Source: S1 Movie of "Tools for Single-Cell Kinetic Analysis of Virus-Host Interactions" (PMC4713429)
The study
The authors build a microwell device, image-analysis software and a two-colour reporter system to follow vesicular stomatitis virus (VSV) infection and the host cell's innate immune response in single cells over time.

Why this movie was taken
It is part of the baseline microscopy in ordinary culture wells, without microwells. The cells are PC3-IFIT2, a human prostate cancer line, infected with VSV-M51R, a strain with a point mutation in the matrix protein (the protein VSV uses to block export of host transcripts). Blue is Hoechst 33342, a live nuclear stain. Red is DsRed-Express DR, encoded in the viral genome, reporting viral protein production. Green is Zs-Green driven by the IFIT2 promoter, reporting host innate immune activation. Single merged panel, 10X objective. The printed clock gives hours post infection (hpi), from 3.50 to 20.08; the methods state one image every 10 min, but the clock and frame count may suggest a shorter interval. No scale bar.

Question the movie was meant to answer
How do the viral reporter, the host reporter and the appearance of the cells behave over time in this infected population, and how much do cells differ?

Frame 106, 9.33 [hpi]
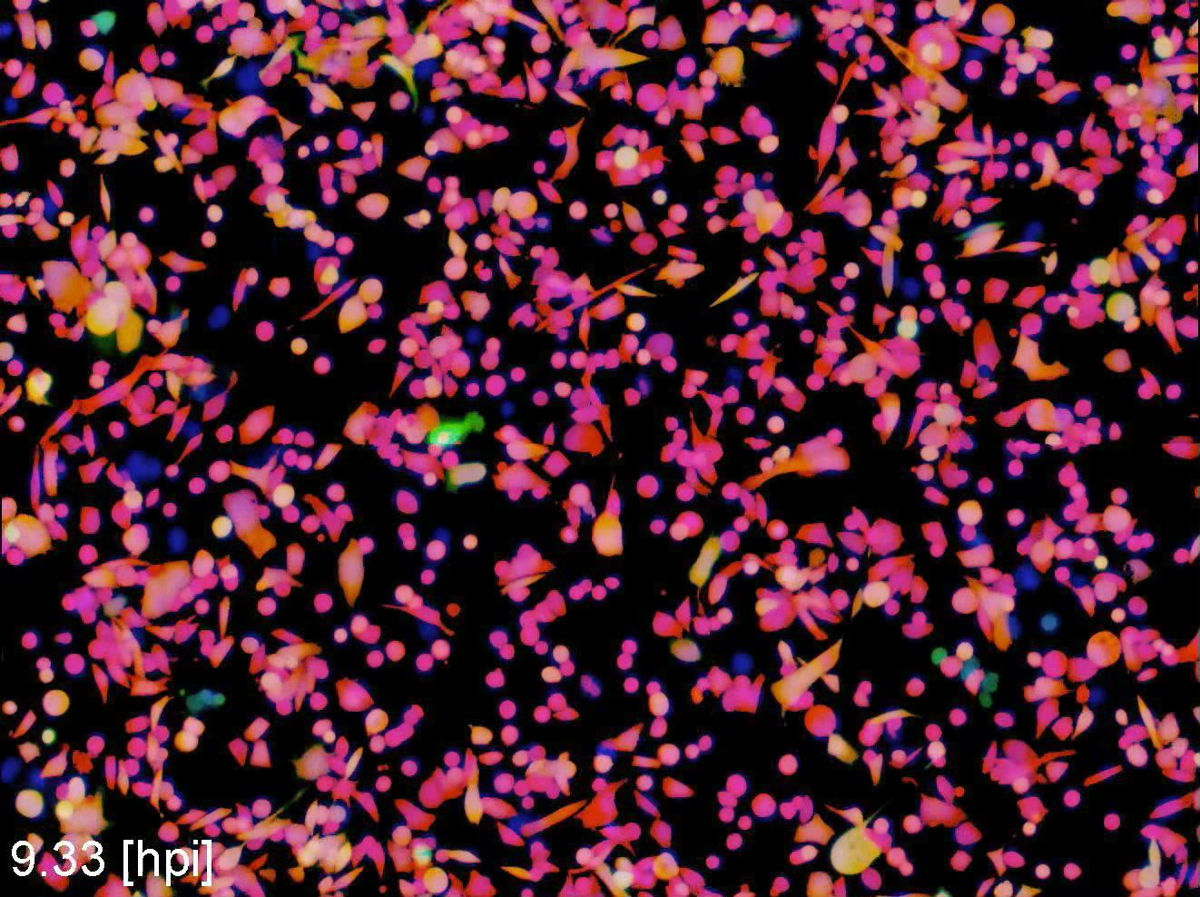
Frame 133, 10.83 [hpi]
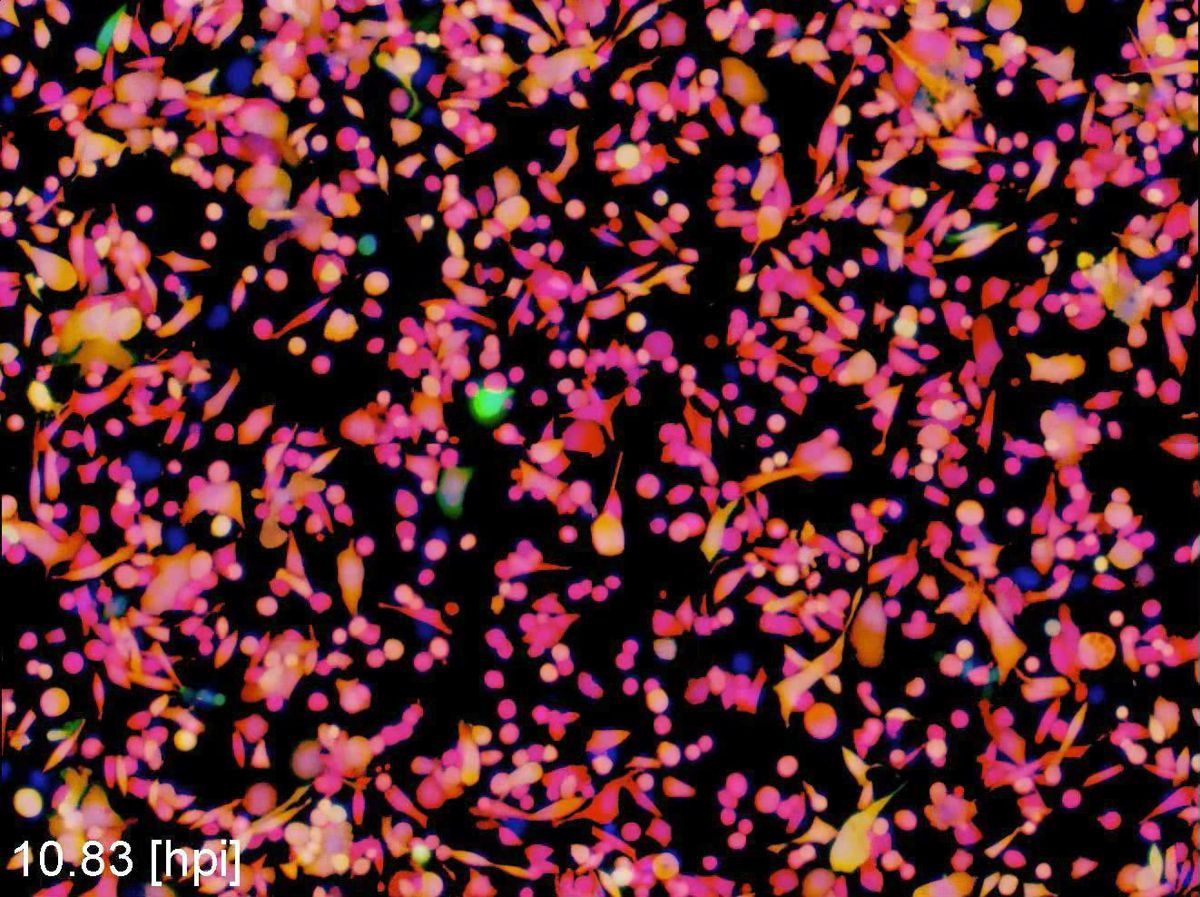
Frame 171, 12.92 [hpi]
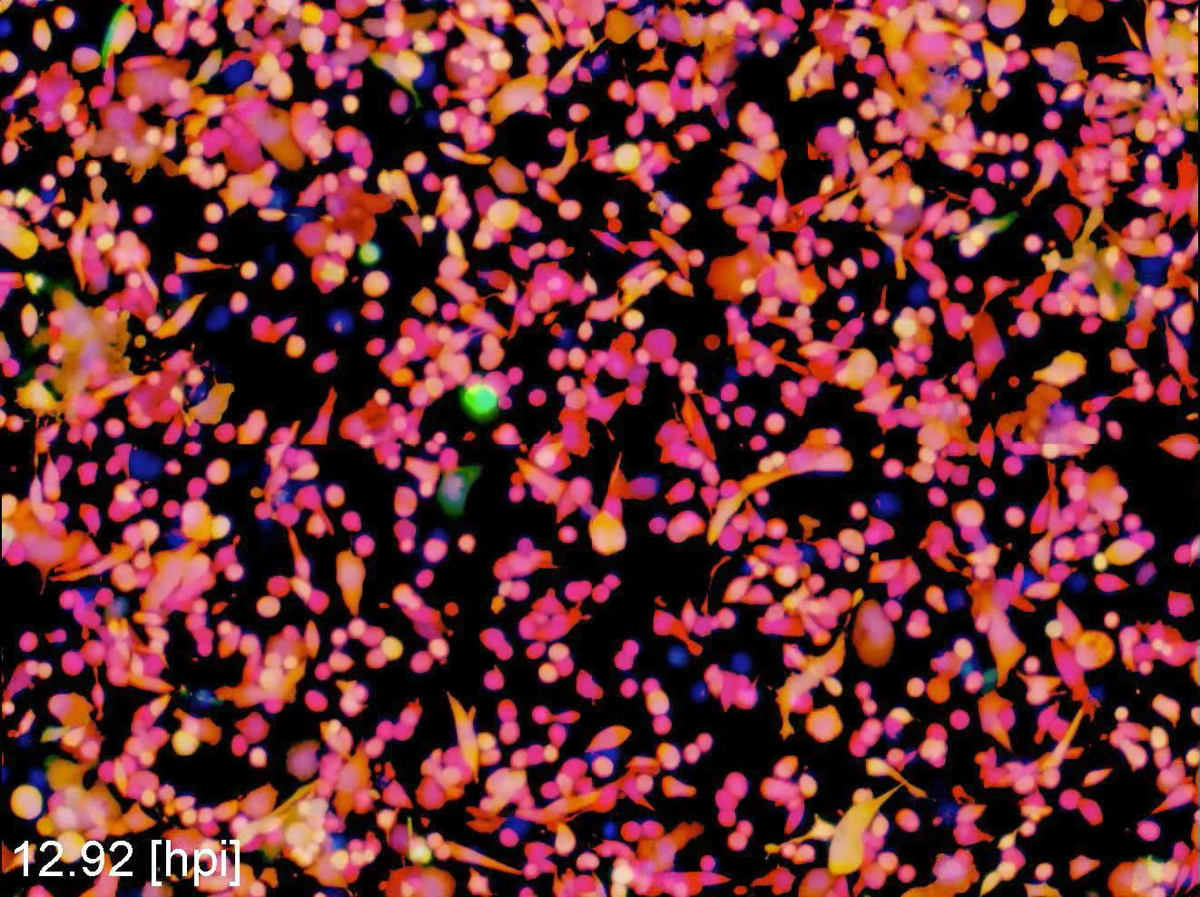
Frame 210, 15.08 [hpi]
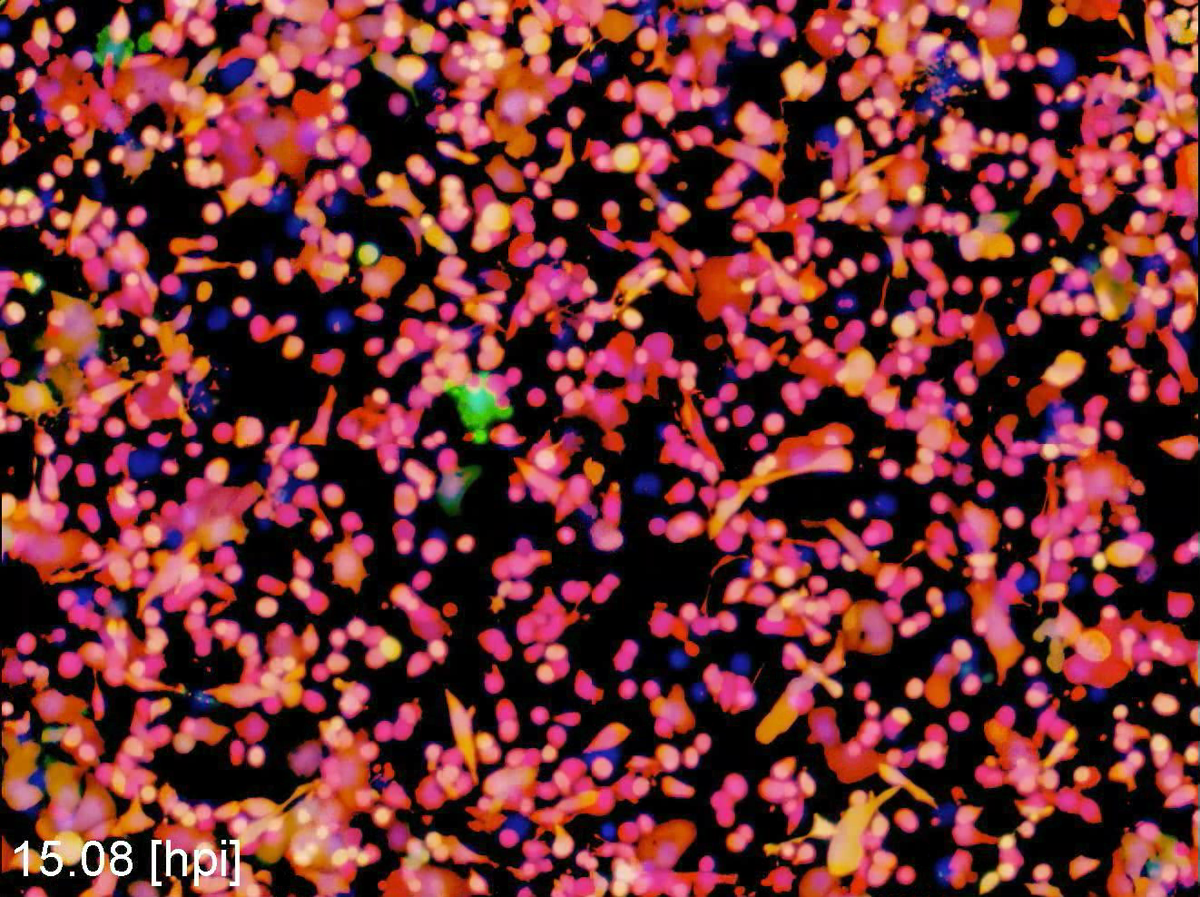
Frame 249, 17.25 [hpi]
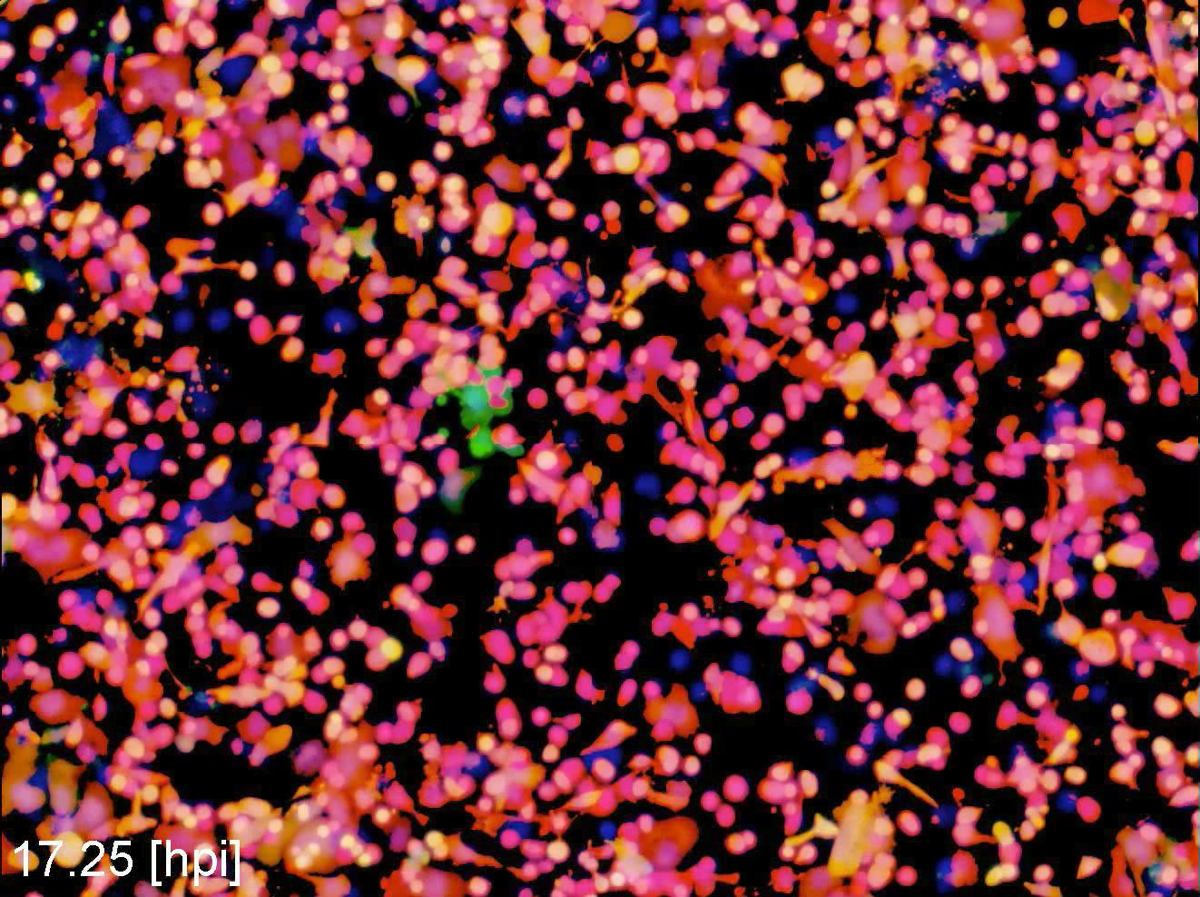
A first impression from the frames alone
One double-positive responder appears to lose and then regain DsRed relative to ZsGreen. Seen: a cell that gained DsRed near 7 hpi re-spreads by about 10 hpi, becomes richer in ZsGreen as DsRed falls about 30% by 12.9 hpi, stays ZsGreen-dominated for hours, then narrows near the end with relatively stronger DsRed. Established: this DsRed variant is destabilised, so falling signal can report falling synthesis. Inference: it could be temporary restraint of viral expression followed by escape. Thinning on spreading and thickening on shrinkage could also change both signals, though the differing ratio is harder to explain that way.

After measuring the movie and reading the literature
One infected cell loses, then regains, viral reporter
In one virus-infected cancer cell the red viral signal faded and later returned while the green defence signal kept fading, but flattening of the cell and movement of signal within it explain part of this, and nothing here shows that defence held the virus back.

Two tests that would settle this could not be run: integration on raw 16-bit images, and blocking interferon signalling. The finding rests on one cell.

That cell is real and can be followed without a break. It switches on the host reporter first, by about 5.5 hpi, gains viral red sharply at about 7 hpi as it rounds, then re-spreads between 8.9 and 9.9 hpi.

The first part of the story is weaker than reported. Over the nucleus red falls from 198 to 149 display units, but green falls from 164 to 124 while cell area more than doubles. Loss of both in step is what flattening gives. The display also appears strongly compressed, since most red cells sit in a narrow band of grey levels although the paper's measurements spread over one to two decades.

The second part holds up better, with limits. Between about 10.5 and 14 hpi, at nearly constant area, red in the outer cell falls to near background while green remains, and from about 14.5 hpi red returns. One spot on the upper-right arm reads red 117, 17, 131 and green 116, 77, 89 at frames 127, 190 and 262. Over the nucleus red climbs to 187 while green slips to 119 and Hoechst stays flat. Background and glare are too low to explain the return.

Several measurements cut against a simple drop and restart. The minimum is reached at different times in different places, and the lower tip stays dark until the last frames. Core red is already rising while arm red falls, as if signal were drawn to the thick centre. Holes in the arm deepen its dip. Integrated late red is nearly flat on a linear reading, and on a log reading red and green fall equally from 10.1 to 13.6 hpi. The ratio nevertheless dips and recovers on both, helped by fading green.

How common this is remains open. Two of 548 tracked cells fell as much early, and 0 of 498 matched the late rise, but the tracker did not recover this cell's own course. In the microwell movie none of 35 spots is a confirmed repeat.

The paper uses the movie for rounding and remarks on varied trajectories; Fig 6 is population-level and Fig 8 shows plateaus. Most of the supplement was not read. Five searches found no match. A modest lag and rebound of red relative to green in one cell is seen; restraint by host defence, and escape from it, are untested.

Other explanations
A. Shape alone (thinning, then thickening): explains the early shared fall; against it, late core red rises about 38 units with green flat or falling and Hoechst flat. About 25% as the whole account, near certain as a part.
B. Compressed display and background subtraction clip weak red in thin regions: for, Fig 6 and S3 spread red-positive cells over one to two decades while most red in the movie lies at 190-250 (log-like display inferred); against, red returns in the arm while green there changes by about 10. About 35% as a major contributor.
C. Redistribution of red towards the cell centre: for, core red rises from 11.5 to 13.6 h while arm red falls; against, the earlier core fall and the later rise in both. About 25% as a contributor.
D. Neighbour overlap or glare: a bright red neighbour touches the top; against, halo under 10 beyond 4 px and recovery in arm and lower body. Below 10%.
E. Leakage of both reporters near 9-11 h: another rounded double-positive cell (near x=116, y=605) dims in both (red 191 to 77, green 148 to 88) and is later overlapped. Against, the target stays spread with Hoechst and regains red. About 10%.
F. A second infection from lysing neighbours drives the late rise: the paper describes second-round infection in open culture; untested, about 10%.

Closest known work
PMC4713429 (opened, source; the only paper opened): same cells, virus and reporters; reports varied trajectories and, in Fig 8, green falling after its peak while red stays on a plateau. Left as new: a fall and return of red relative to green in one cell. PMC4117750 (title and abstract opening only): single-cell live imaging of viral interferon antagonists against interferon-beta activation, with inducible viral proteins rather than a replicating reporter virus. PMC10695362 (abstract opening only): stress granules interfering with viral protein expression; a possible mechanism, different viruses. Five searches showed no VSV report of this in titles or openings.

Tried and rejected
Tests the claim needs and that could not be run: whole-cell integration on raw 16-bit images, and an interferon-signalling inhibitor. Pixelwise screen for red dips: mostly moving cells, rejected. Automatic tracks: 1151 tracks over 60 points, 29 with a dip of 25 or more, 9 of these with green above 80 at the minimum; two of the strongest were viewed, one bursting and one dimming then overlapped, the other 7 were not checked by eye. The tracker holds the target only from frame 151 and scores its dip as 8, so it fails its own positive control and its counts cannot prove rarity. With that caution: 2 of 548 tracks fell by 40 or more in red between about 8.5 and 11 h (1 with green falling too); 0 of 498 combined a late red rise of 30 or more with no green gain; medians +10 red, +10 green. First automatic mask captured neighbours at times.

